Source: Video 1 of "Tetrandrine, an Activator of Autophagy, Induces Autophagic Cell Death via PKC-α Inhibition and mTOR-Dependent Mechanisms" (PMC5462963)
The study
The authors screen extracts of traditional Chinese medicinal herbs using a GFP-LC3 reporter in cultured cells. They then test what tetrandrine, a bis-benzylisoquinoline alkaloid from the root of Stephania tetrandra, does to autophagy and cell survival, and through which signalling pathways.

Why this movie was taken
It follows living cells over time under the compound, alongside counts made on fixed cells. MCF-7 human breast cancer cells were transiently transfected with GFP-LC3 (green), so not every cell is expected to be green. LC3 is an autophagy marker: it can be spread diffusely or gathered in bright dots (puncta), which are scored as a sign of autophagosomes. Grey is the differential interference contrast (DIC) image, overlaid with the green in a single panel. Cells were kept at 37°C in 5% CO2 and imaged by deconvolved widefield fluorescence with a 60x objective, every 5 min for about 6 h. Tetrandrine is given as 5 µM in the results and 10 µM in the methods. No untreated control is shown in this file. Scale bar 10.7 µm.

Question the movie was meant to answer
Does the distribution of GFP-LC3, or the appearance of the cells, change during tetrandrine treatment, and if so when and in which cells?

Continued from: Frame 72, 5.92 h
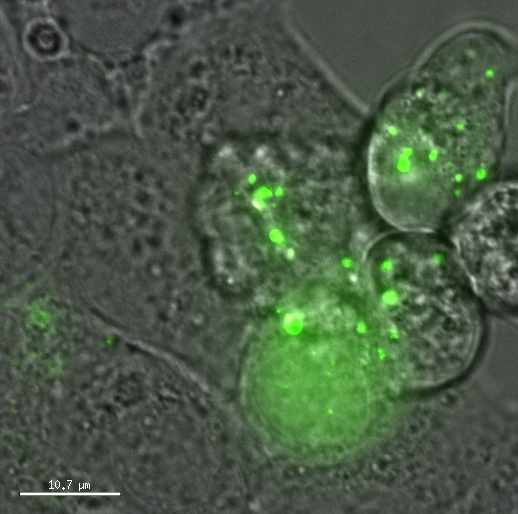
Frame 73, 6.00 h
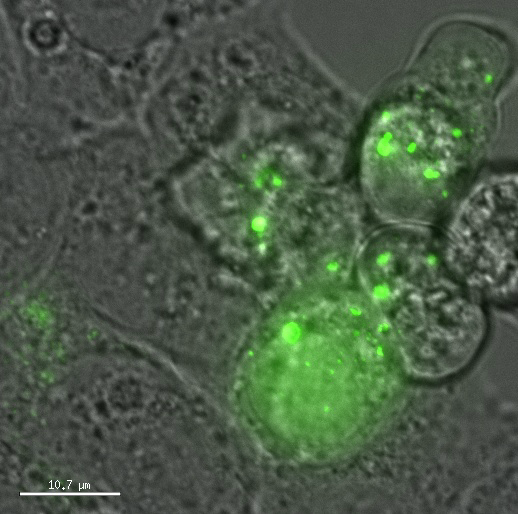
Contraction becomes uneven within these rounded MCF-7 cells. In five minutes the upper cell forms a neck between a compact, granule-rich body and a smooth, granule-poor lobe. A cortical actomyosin band squeezing cytoplasm into a large bleb or blunt protrusion would explain this. The weakly expressing cell also gains a waist, with granules crowded into its lower half. The dim cell instead pushes out an angular corner by about 3 µm, so its contraction is not one-way. None visibly fragments, so stress or early death remains possible but apoptosis is unproven.

GFP-LC3 structures are carried along rather than cleared. The upper cell's lobed body shifts about 2 µm with its neighbours, while two nearby puncta probably come into contact. The dim cell's clump fades to a faint patch and a dot, through focus, dispersal or quenching. The weak cell's large punctum is plainly ring-shaped. The bright cell keeps its large vesicle and nuclear reporter.

Over six hours, persistent large puncta appeared before rounding, but flux and tetrandrine's role remain unresolved without controls.

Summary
MCF-7 cells hold most LC3 as a soluble pool shared by cytosol and nucleus, and lipidation draws it onto membranes. At 0.00 h the expressing cells were spread and joined, with diffuse reporter and a few small puncta. Free edges retracted from 0.50 to 1.17 h, before LC3 clearly changed. Persistent bright puncta then built up from 1.25 h. In the joined group, distinct puncta numbered about 10 until 1.17 h, about 22 by 2.08 h and about 30 by 3.42-3.83 h, then mostly 25-38. Those above about 0.5 µm² rose from 0-2 to 11 at 3.08 h and 16 at 3.83 h. Both number and size therefore grew, while existing puncta moved, clustered and persisted, which fits formation exceeding clearance. By 3.08 h one in the bright cell looked ring-like, as expected for LC3 around a vesicle, and by 3.75-4.00 h that cell carried one about 2 µm wide.

The group then pulled apart. The upper cell rounded at 4.00-4.25 h, blebbed at 5.08 h and partly recovered by 5.17 h. A weakly expressing cell beside the bright one rounded from about 4.2 h and the dim cell contracted from about 5.6 h; by 6.00 h the upper cell was necked. Actomyosin tension with weakening adhesion would probably explain this. The bright cell kept diffuse and nuclear reporter, and distant neighbours stayed spread.

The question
The movie answers this partly. Both features change. GFP-LC3 shifts from mostly diffuse (0.00, 1.17 h) to persistent large puncta from about 1.5 h in and beside the bright and upper cells, later also clear in the dim cell and the weakly expressing cell (3.42, 4.00, 6.00 h). Marked rounding follows from about 4 h, mainly in the upper, weakly expressing and dim cells, while the bright cell is less affected.

It cannot show that tetrandrine caused either change, since there is no untreated control and the dose is uncertain. Nor can it separate faster autophagosome formation from blocked clearance; other work reports tetrandrine as an autophagy agonist (PMC4429611) and, in myoblasts, as both activating early steps and blocking late flux (PMC9331307). Few cells, focus shifts (0.08 h unusable) and field movement limit counting, and death is unproven.

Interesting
First, ring-like LC3 vesicles up to about 2 µm wide (3.08-4.00 h in the bright cell, 4.75-6.00 h in the weak expressor) are large for typical autophagosomes. They could be fused autophagosomes or swollen endolysosomes carrying LC3 on a single membrane, as lysosomotropic drugs and ionophores can cause (PMC5813257). Their appearance in a weak expressor makes simple overexpression aggregates less likely. Enlargement is fairly certain, identity is not. LAMP1 co-imaging, correlative electron microscopy, FIP200 knockout, the ATG16L1 K490A mutant and tandem mRFP-GFP-LC3 would test this.

Second, blebs retracted within five minutes (5.08-5.17 h) and rounded cells did not visibly fragment. MCF-7 cells lack caspase-3 yet still die, and staurosporine fragments their DNA (PMC2376174), which DIC cannot show, so absent visible fragmentation does not exclude death. Reversible contractile stress is plausible, with moderate confidence. Drug washout, a ROCK inhibitor, annexin V with propidium iodide and caspase-3 restoration would help.

Third, diffuse reporter falls by about half or more in the upper and dim cells by 6.00 h, with much of the dim cell's loss by 4.42 h, but by only about a fifth to a third in the bright cell. Bleaching alone should take a similar fraction from each, so membrane recruitment, leakage, changed cell shape or focus probably contributes; confidence is low. Co-expressed free mCherry, lipidation-defective LC3 G120A and z-stacks would separate these.

